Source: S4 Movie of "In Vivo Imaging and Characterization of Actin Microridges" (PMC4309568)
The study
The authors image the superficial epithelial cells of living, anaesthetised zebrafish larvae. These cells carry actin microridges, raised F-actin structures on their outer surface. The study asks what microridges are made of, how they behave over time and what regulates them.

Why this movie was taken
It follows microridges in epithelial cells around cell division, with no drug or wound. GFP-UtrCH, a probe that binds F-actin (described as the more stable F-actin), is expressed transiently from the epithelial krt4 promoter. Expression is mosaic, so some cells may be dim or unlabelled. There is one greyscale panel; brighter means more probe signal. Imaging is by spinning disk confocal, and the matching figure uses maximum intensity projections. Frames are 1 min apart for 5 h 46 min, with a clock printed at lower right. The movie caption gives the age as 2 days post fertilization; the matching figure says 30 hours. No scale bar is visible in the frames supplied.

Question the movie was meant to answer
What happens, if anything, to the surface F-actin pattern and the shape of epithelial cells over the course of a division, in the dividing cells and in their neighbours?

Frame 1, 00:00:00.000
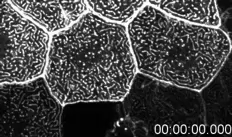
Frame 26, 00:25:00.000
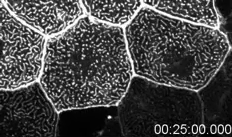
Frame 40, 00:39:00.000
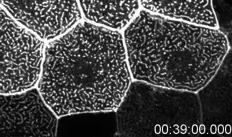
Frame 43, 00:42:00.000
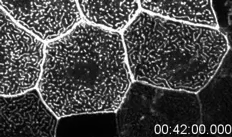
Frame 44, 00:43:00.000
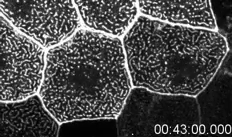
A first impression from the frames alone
Non-dividing neighbours change from ridges to separate actin dots and stay dotted for hours. Seen: the upper cells carry winding ridges at frame 1, are mostly dots by about frame 99, and stay mostly dotted to frame 347 without rounding or furrowing. The daughters below rebuild ridges over the last two hours. The dots stay bright and numerous, so these cells do not lose pegs as the mitotic cells do. Inference: a dotted surface may be a lasting state of its own, in which pegs survive but do not join, set by stretch, low apical contractility, age or imaging. The background describes the division sequence, not a lasting peg state in cells that do not divide.

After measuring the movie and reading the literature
Skin cells beside dividing cells become dotted too
In one film of living zebrafish skin, four of four well-measured cells next to two dividing cells had their winding actin ridges break into dots without dividing, at first about as fast as the dividing cells, and they were still mostly dotted when the film ended.

What cannot be tested comes first. There is no unilluminated control, no myosin or tension reporter, no hours-long film without divisions, and nothing after frame 347. The cause and permanence of the change are open, and everything below concerns one field in one fish.

Zebrafish skin cells carry winding actin ridges that assemble from separate dots, or pegs. The movie was published to show that ridges shorten, vanish and return around cell division. The first reader noticed that cells above the two dividers also turned dotted.

That is real. Four of four bright non-dividing neighbours became dotted: the share of round features rose from 0.21-0.36 to 0.46-0.60. The same strip of surface, followed throughout, shows it too, and blur, dimming or clipping do not produce a change of this size. Two dim cells changed less and are poorly measured. Feature density stayed constant in the upper-left cell, consistent with ridges breaking into dots rather than disappearing.

Up to frame 150, three of the four neighbours turned dotted at rates that overlap those of both dividers; the left one was slower. Only the two dividers then lost the dots themselves. So in this field the early shortening, which the paper assigns to the run-up to cytokinesis, is not specific to dividing cells.

Two measurements weaken the first reader's account. Late in the film the three upper cells drift slightly back toward ridges, significantly in two, which argues against a lasting state. And although all four daughters end more ridged than the upper cells, they do not all keep rebuilding: two are flat after frame 230 and one becomes rounder, while ridge length still grows in one.

The best account is ordinary, reversible ridge-peg exchange tipped toward pegs across the patch. Stress from hours of one-minute imaging is the leading single cause, because onset is at frame 1 and a cell imaged every 15 minutes did not drift, but that cell was older and alone. Against it, daughters become ridged under the same light. Stretch did not start the change in the one cell where I could test it. Ageing predicts the opposite.

Figure 3A shows the dotted neighbours, but the text says only that neighbours change shape without losing ridges. Reversion to dots is known under actin drugs, including in this paper's Figure 5, and around division. What is left as new is the same change in undivided neighbours. Two relevant papers could not be opened. Imaging such a patch only at the start and after four hours would decide whether imaging is the cause.

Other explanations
1. Imaging, anaesthetic or mounting stress (about 35%, within the 60%). For: onset at frame 1; 1-min z-stacks for nearly 6 h; the dimmest cells change least; S2 at 15-min intervals does not drift, but it is older and one cell. Against: 4 daughters become ridged; the upper cells drift slightly back while imaging continues.

2. Stretch by the neighbours' division (about 15%). Against as initiator: UM base 59.3 px at frame 5 and 58.5 at 195, with dots already formed; tested in UM only. For as maintainer: it lengthens to 65-73 px after the furrow, and 1 stretched S5 cell becomes rounder. Against as maintainer: UM drifts back, if anything, while still long, and the UL/D1 edge shortens (46.0 to 34.6-40.9 px). D1 and D2 outlines grow about 12% and 21% as ridges shorten, which would fit general apical relaxation.

3. Early mitotic programme in the neighbours (about 10%). For: similar early slope. Against: 0 of 3 upper cells lose their dots, round up or furrow by the end. Division afterwards is untested.

4. A distinct lasting peg state in undivided cells (about 7%, lowered). Against: late partial reversal; dim LL stays ridged; the film ends too soon.

5. Age (about 3%). SEM shows trunk ridges kept and more prominent from 1 to 9 dpf.

6. Blur, bleaching or sampling artefact (under 5%); same-strip and blur tests argue against it.

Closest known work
Nearest opened: PMC4309568 (source). Same cells, pegs in dividers, and the neighbours' dots visible in Fig 3A. What is left as new is only the measurement that 4 of 4 bright non-dividers in this field make the same ridge-to-dot change, so the early shortening is not division-specific here.

PMC7535935 (opened, passages): peg coalescence makes ridges; ridges dissolve before division and reassemble at the end of cytokinesis; CK666 returns F-actin to peg-like form; more labile at 24 h. Differs: no undivided, undrugged neighbours in the passages read.
PMC6704121 (opened, passages): dots precede ridges; Arp2/3 block breaks ridges. Differs: development or drug.
PMC10238495 (opened, passages): ridge growth and fragmentation near 48 h over short times. Differs: no hours-long dotted phase in the passages read.
PMC4895443 (opened, passages): aPKC, Lgl and myosin set ridge length. Differs: genetic or drug changes.
Not opened (not found by search, seen as citations): van Loon 2020 J Cell Biol and 2021 Mol Biol Cell; either could contain this.

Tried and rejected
- Fraction of skeleton in long objects: too noisy in clipped cells.
- First measuring script failed on a library argument.
- Blur, dimming plus noise, clipping and changing view of the cell (same-strip test): rejected as causes.
- First bootstrap ignored frame-to-frame dependence; redone with 20-min blocks.
- Stretch as initiator: rejected for UM only.
- Claim that daughters keep rebuilding for two hours: not supported by roundness, though D2a ridges lengthen.
- "Lasting state": weakened by the late reversal.
- LL and R1 as a light-dose control: too dim, and LL leaves the frame.
- Whole apical area of the upper cells: not measurable.
- S5 polygons are fixed and hand-drawn; S2 has a different pixel scale, so only its trend is used.

